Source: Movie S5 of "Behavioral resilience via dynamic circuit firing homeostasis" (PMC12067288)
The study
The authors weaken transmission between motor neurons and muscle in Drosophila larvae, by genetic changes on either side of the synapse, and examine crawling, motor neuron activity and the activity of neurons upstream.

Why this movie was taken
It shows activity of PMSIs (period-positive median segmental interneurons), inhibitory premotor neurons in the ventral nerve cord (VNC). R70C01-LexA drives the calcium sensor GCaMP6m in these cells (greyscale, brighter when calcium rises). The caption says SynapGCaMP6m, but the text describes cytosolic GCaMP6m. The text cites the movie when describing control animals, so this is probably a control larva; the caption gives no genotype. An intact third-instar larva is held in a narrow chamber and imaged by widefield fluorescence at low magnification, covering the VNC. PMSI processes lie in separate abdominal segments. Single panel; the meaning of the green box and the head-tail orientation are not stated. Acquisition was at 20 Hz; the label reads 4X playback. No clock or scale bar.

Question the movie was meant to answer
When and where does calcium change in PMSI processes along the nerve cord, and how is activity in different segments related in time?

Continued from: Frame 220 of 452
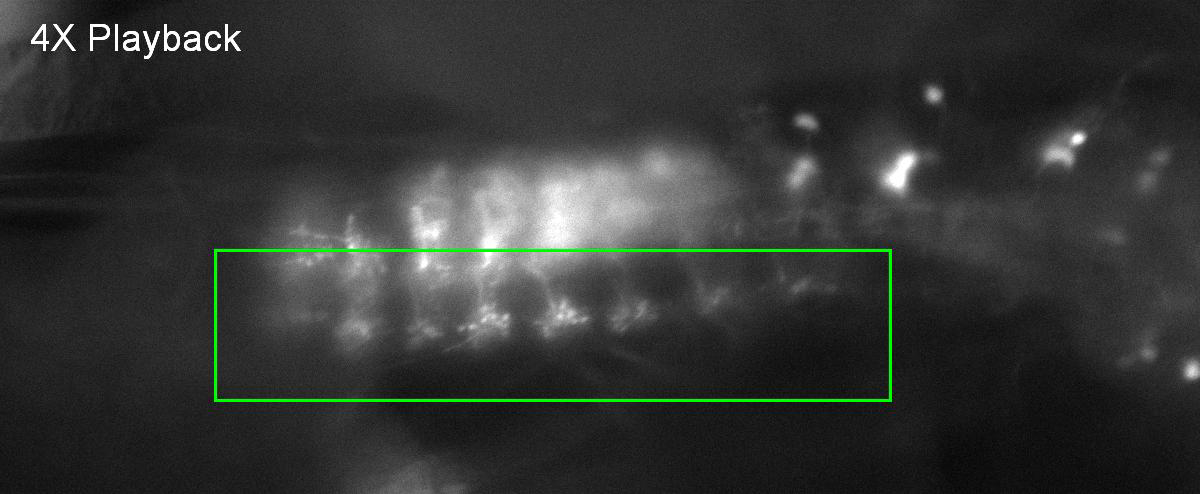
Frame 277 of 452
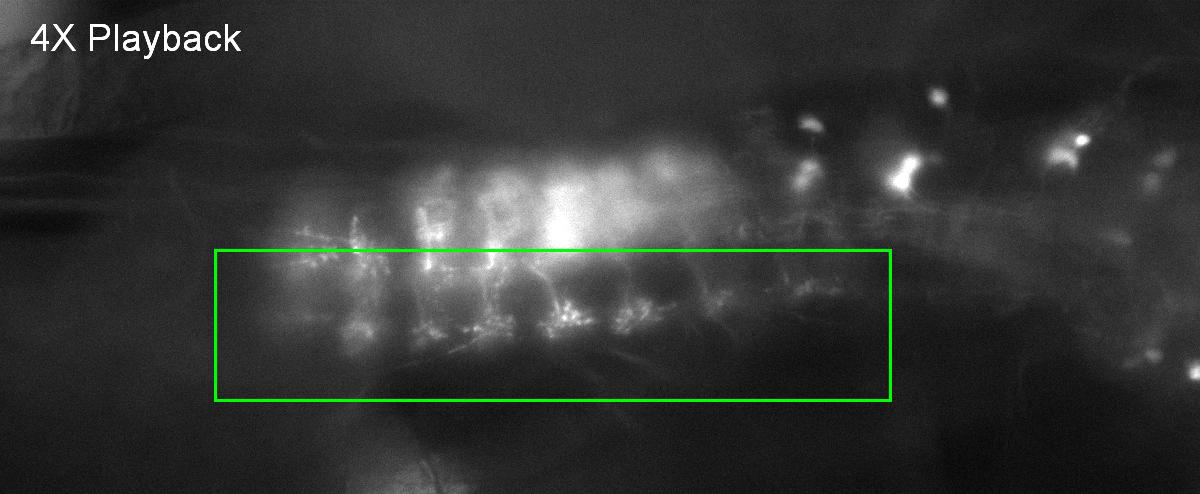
PMSI activity completes its third step, passing to the next segment in the same direction. Over these 57 frames (about 2.9 s if all are shown), the long-leading varicosities lose calcium, while the neighbour ahead pulls clear from the first frames, peaks about 1.5 s in and then nearly holds its level. The next arbor along also gains calcium by the end, so recruitment is already spreading beyond the new leader. Toward the midline, the old leader's process dims as the glow beside the new leader strengthens, so medial parts of each segment follow the same order, though part of this glow saturates.

The fall shows that the old leader's long plateau included sustained activity: it led for about 6.3 s, against about 2.4 s for the segment before it. The plateau ended only once the segment ahead had reached the same level, as if release of one segment were tied to recruitment of the next. In other work, excitatory neurons that feed PMSIs in adjacent segments could provide such a link (PMC6572865), but they are not imaged here.

The cord's pulls become weaker and less regular, with small slides toward the wave's starting end at about 1.8 s and 2.7 s into the interval. Neighbouring arbors change oppositely, so movement alone cannot explain the handover.

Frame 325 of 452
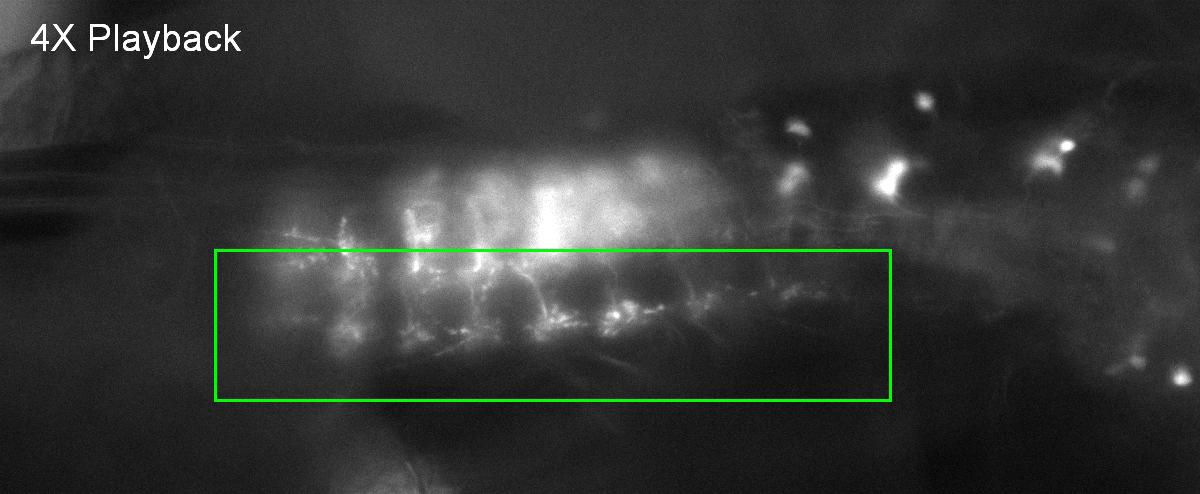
PMSI activity passes on by one more segment in the same direction, the fourth step of the wave. Over these 48 frames (about 2.4 s if all are shown), the previous leader's varicosities lose calcium gradually, while those ahead gain it mostly in the second half, overtake near the end and finish brightest. The next arbor along shows a slight rise, possibly early recruitment. Each segment's turn therefore again overlaps its neighbour's. The outgoing segment led for about 5 s, so long turns are not unique to the one before it.

The old leader's feeding neurite stands out more clearly as its beads dim, so defocus alone is a poor explanation; calcium probably falls most visibly where the terminals are, although the neurite's gain could partly come from a fading background. The midline glow beside the old leader stays near saturation, which could mask a fall, while that beside the new leader strengthens. The medial signal thus follows the arbors at least in its rise.

The cord shifts back toward the wave's starting end, opposite to the wave's travel, so its movement does not carry the activity forward.

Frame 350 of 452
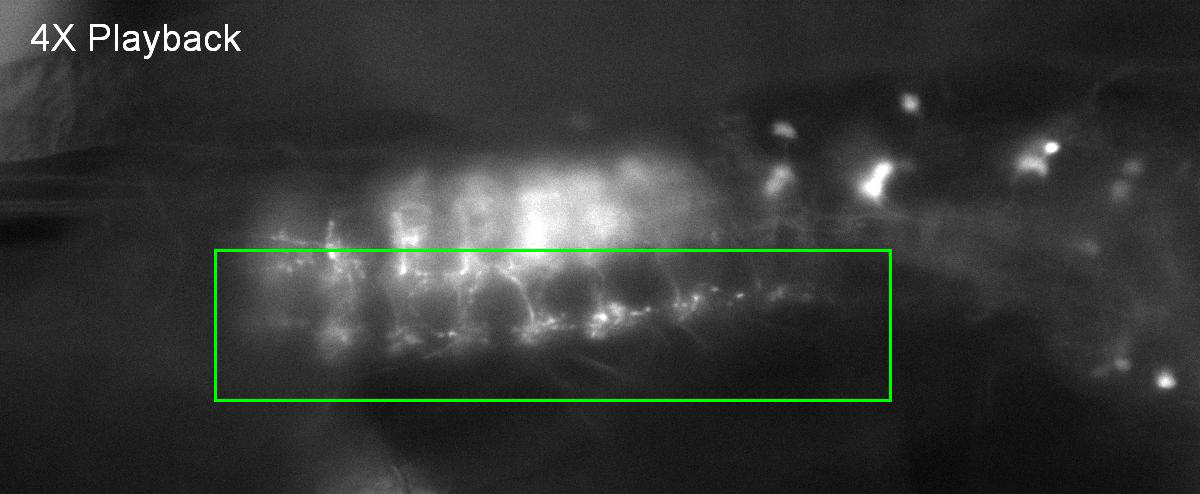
PMSI activity remains centred on the same segment and spreads strongly to the next one in the wave's direction. Over these 25 frames (about 1.3 s if all are shown), the leading varicosities stay brightest and the arbor behind loses more calcium, while the beads ahead rise from slightly above rest to clearly bright. This is the recruitment phase of a fifth step, with the usual overlap between segments, but the lead has not yet changed.

Near the midline, the glow beside the current leader strengthens while the intense glow beside the previous leader barely weakens. The medial signal therefore follows the same segment order as the arbors but fades later, although blur and near-saturation limit this reading, and it cannot be assigned to one side of the body.

The cord and the bright cells beyond it slide smoothly together toward the wave's starting end, unlike the earlier quick jerks and slow returns. PMSI activity again spreads against this movement, so displacement does not explain it.

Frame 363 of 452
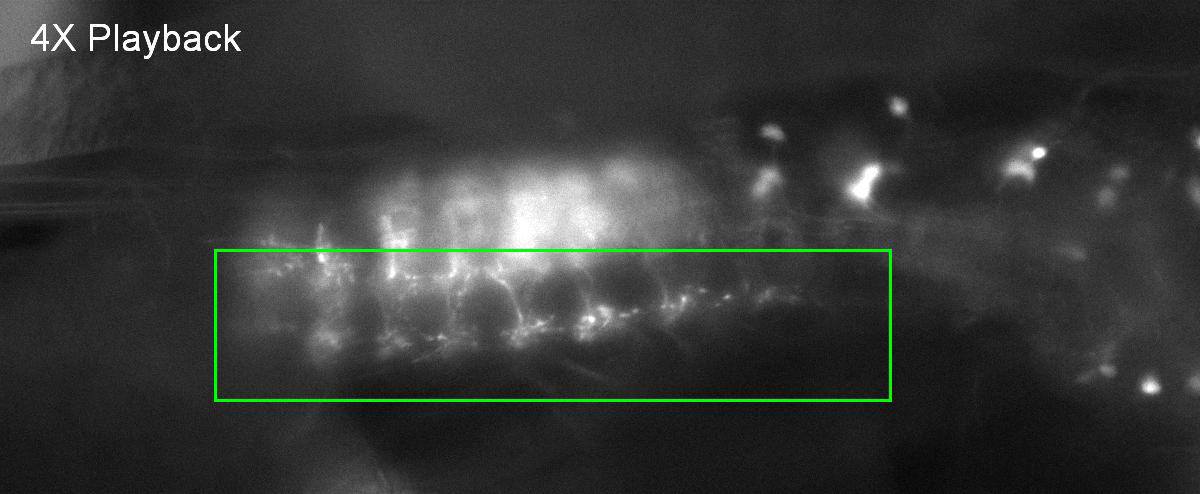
PMSI activity stays with the same leading segment over these 13 frames, about 0.65 s if all are shown. The leader's varicosities remain the brightest in the boxed row and have stopped rising, while the arbor behind keeps its lower level with its feeding neurite still distinct. The next segment gains a little more calcium on top of its earlier rise. The fifth step is therefore progressing but still incomplete, as expected if a handover takes several seconds. The midline glow beside the leader also strengthens further, so the medial signal is still building in this segment just as its lateral beads level off.

The nerve cord continues its smooth slide toward the wave's starting end. The bright cells beyond the arbors travel slightly farther than the arbors and also shift sideways, so the tissue is probably compressing or rotating a little, not moving perfectly as one piece. A slow body-wall contraction could do this, which would differ from the earlier brief jerks, but no contracting muscle can be identified.

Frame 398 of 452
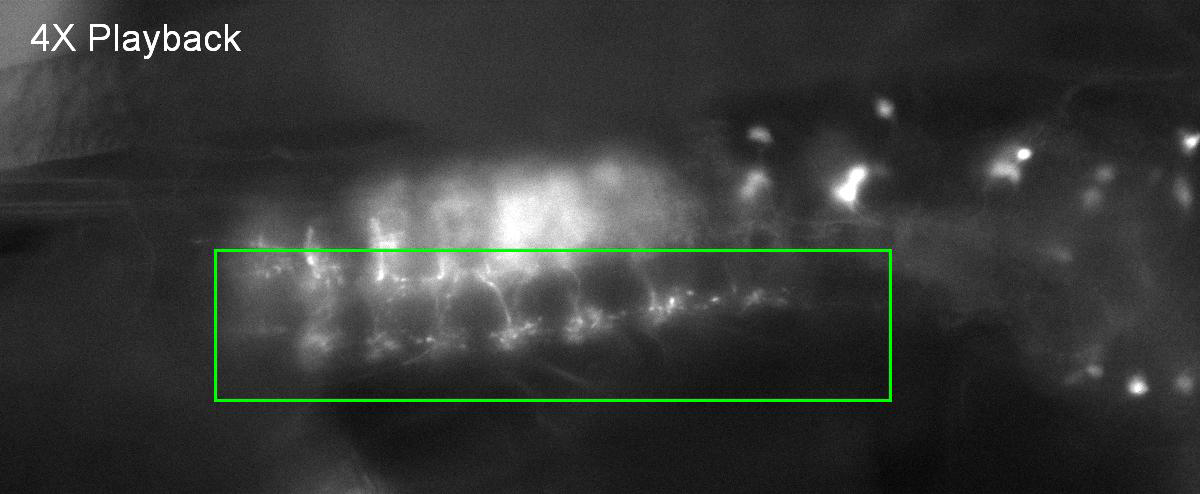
PMSI activity completes its fifth step, passing to the next segment in the same direction. Over these 35 frames (about 1.8 s if all are shown), the previous leader's varicosities lose calcium gradually, and its brightest beads fade into a softer cluster. Those ahead gain calcium, clearly lead in the last part, and show a more distinct feeding neurite. The arbor behind the old leader fades far less and remains sharp, so defocus or fading of the whole cord is a poor explanation. The segment beyond the new leader has begun a small rise, the early recruitment seen ahead of the other leaders.

The lead changes about 3.5 s after the previous change, so turns are becoming shorter after the two long ones. Regular spread to the adjacent segment fits recruitment passed along the segmental chain, though the neurons driving PMSIs are not imaged. The midline glow beside the old leader stops rising and starts to slip, later than its beads. The cord's smooth slide continues toward the wave's starting end, mostly early on, again opposite to the activity.

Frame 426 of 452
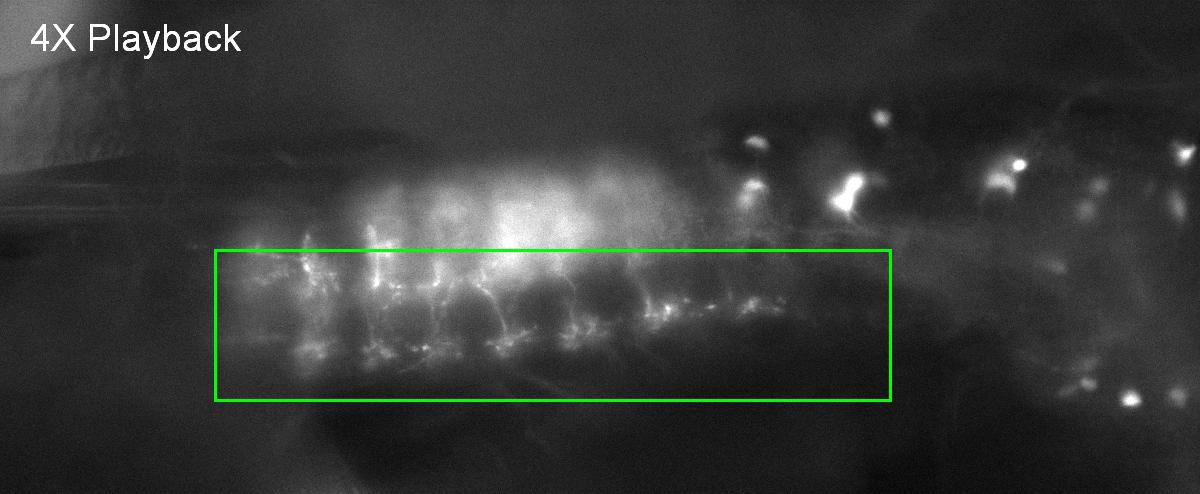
PMSI activity stays centred on the segment that took the lead in the fifth step, while the next one along joins. Over these 28 frames (about 1.4 s if all are shown), the leader's varicosities and feeding neurite remain distinct and bright near their peak, and the two segments behind it both lose calcium. The beads ahead become clearly brighter by the end, which continues their earlier small rise and marks recruitment for a sixth step. Fine processes near the wave's starting end also look somewhat crisper, so better focus may add to this, but it cannot explain falls and rises in neighbouring arbors at once. Handover is not yet complete.

The midline glow beside the two previous leaders weakens together, and more than before. That fits the medial signal of these segments declining after their beads, although both fall at nearly the same moment, so a tilt or focus change of the cord could contribute.

The nerve cord keeps drifting toward the wave's starting end, now with a clear sideways component. The bright cells beyond the arbors move sideways at least as far, so the tissue still seems to be pulled slowly, from an unseen source.

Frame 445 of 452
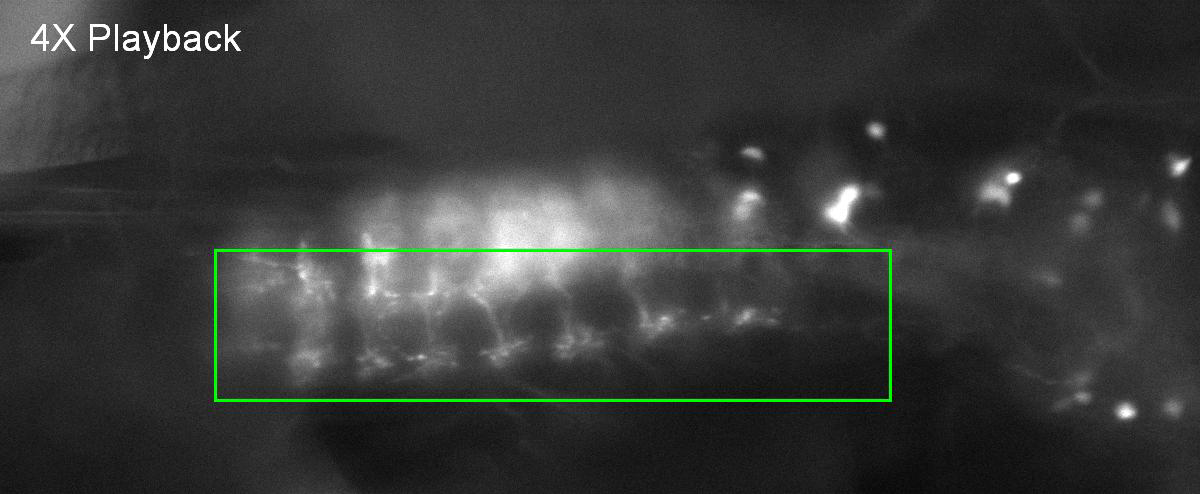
PMSI activity is withdrawing from the segment that led after the fifth step, while the next one along keeps gaining a little calcium. Over these 19 frames (about 1 s if all are shown), the leader's brightest beads fade quickly and its feeding neurite becomes fainter. The terminal arbor ahead edges upward and is now nearly as bright. It has been rising since the leader's own turn began, so the sixth step looks like the others: recruitment ahead overlaps with the leader's decline.

The leader's decline begins before all the arbors soften late in the interval, so it is probably falling calcium, with motion or focus exaggerating the final drop. The fall again fits tapering PMSI firing combined with GCaMP6m decay. The arbors where the wave began show no clear new rise, so there is no sign of a second wave.

The midline glow beside the earlier leaders changes little now. The nerve cord keeps drifting sideways and toward the wave's starting end, opposite to the activity.

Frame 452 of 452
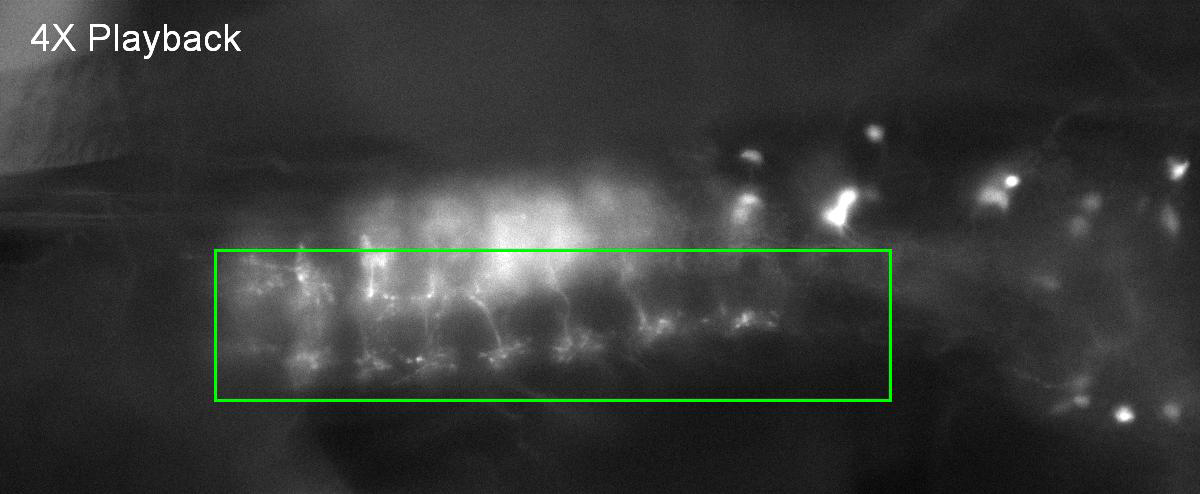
PMSI activity shifts to the last arbor in the row over these seven frames, about 0.35 s if all are shown. Its brightest varicosities edge past those of the fifth-step leader, which continue to fade, so a sixth step is just completing, with the new leader possibly still rising as the movie ends. Beads and neurites regain some sharpness in several segments, including those where the wave began, so part of the earlier softening was motion or focus, and this crispness is no evidence of a second wave. The last arbor's gain is real recruitment, because it has built up over several seconds to well above its level at the start. The cord has almost stopped drifting.

Across the movie, PMSIs were recruited in one direction through six steps, the last barely complete. Each middle segment led for about 2.4 to 6.3 s, with its neighbour ahead already rising. Overlapping rises and falls in neighbouring segments fit inhibition travelling along the motor circuit. PMSIs are active in both forward and backward waves (PMC6572865), so the cell type does not reveal the direction of crawling. Timing against motor neurons and whether both sides act together remain unresolved.

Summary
In each nerve-cord segment, PMSIs inhibit motor neurons. In other work this ends motor bursts promptly, which helps crawling waves move quickly. Here GCaMP6m shows one wave of PMSI calcium passing along the row of arbors in one direction. If every 20 Hz frame is shown, the movie covers about 22.6 s. The first segment leads at the start; the second takes over at about 2.2 s, the third at 4.6 s, the fourth at 10.9 s, the fifth at 15.9 s and the sixth at 19.3 s. The seventh edges ahead at 22.4 s. The third segment leads longest, about 6.3 s, on a plateau during which the fourth rises steadily until it matches it. Calcium falls gradually in one segment as it rises in the next, so recruitment overlaps. The cord jerks and drifts, but neighbouring arbors change oppositely, so movement alone cannot explain the sequence. The steps are slow: a forward wave takes about 1 s in crawling larvae, and forward waves in isolated nerve cords advance about 1.6 s per segment (PMC4637366). Confinement may contribute, since restricted larvae also show long cycles (PMC10409504).

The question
The movie answers this well for one wave. PMSI calcium rises in adjacent segments in strict order, with overlap and 2.4 to 6.3 s between changes of leader. Frames 1, 58, 115, 277, 325, 398 and 452 show the successive leaders, and frames 115 to 219 the slow third-to-fourth handover. The last change (frames 445 to 452) is only just complete. Medial processes and glow follow the same segment order (frames 58, 115, 277 and 350), often fading later than the beads, but they may belong to the same cells or to the other side, so left-right coordination is not shown. Head-tail direction is not stated. The group's forward-crawling muscle movie runs the same way across the view, which hints at a forward wave only if the larvae were mounted alike. Timing against motor neurons and muscle, and repeatability, remain unknown. One wave in one larva of unstated genotype cannot show how weaker neuromuscular transmission changes PMSIs.

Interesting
1. The third segment stays bright for over 6 s and falls only when the fourth has caught up (frames 115 to 277). Release of one segment may depend on recruitment of the next, perhaps through feedback between segments. The plateau and slow rise are fairly certain; the cause is a guess. Image PMSIs and muscle together, and silence proprioceptors or the neurons linking adjacent PMSIs.

2. The cord jerks about every 1.6 to 1.7 s (frames 120, 152, 186 and 219), all while the third segment leads or is being matched; weaker, less regular pulls follow. Gut, pharyngeal or body-wall muscle could pull it. The rhythm of the four jerks is well supported, but its source and any link to the slow handover are not. Label candidate muscles and track them alongside the cord over many waves.

3. As the fourth segment's wave passes (frames 277 to 325), its beads dim while their feeding neurite stands out more. PMSI calcium may change mainly at release sites, or differ in timing along the cell. Confidence is low, because focus and a fading background could contribute. Co-express a calcium-insensitive red protein and measure the ratio in beads and neurites.

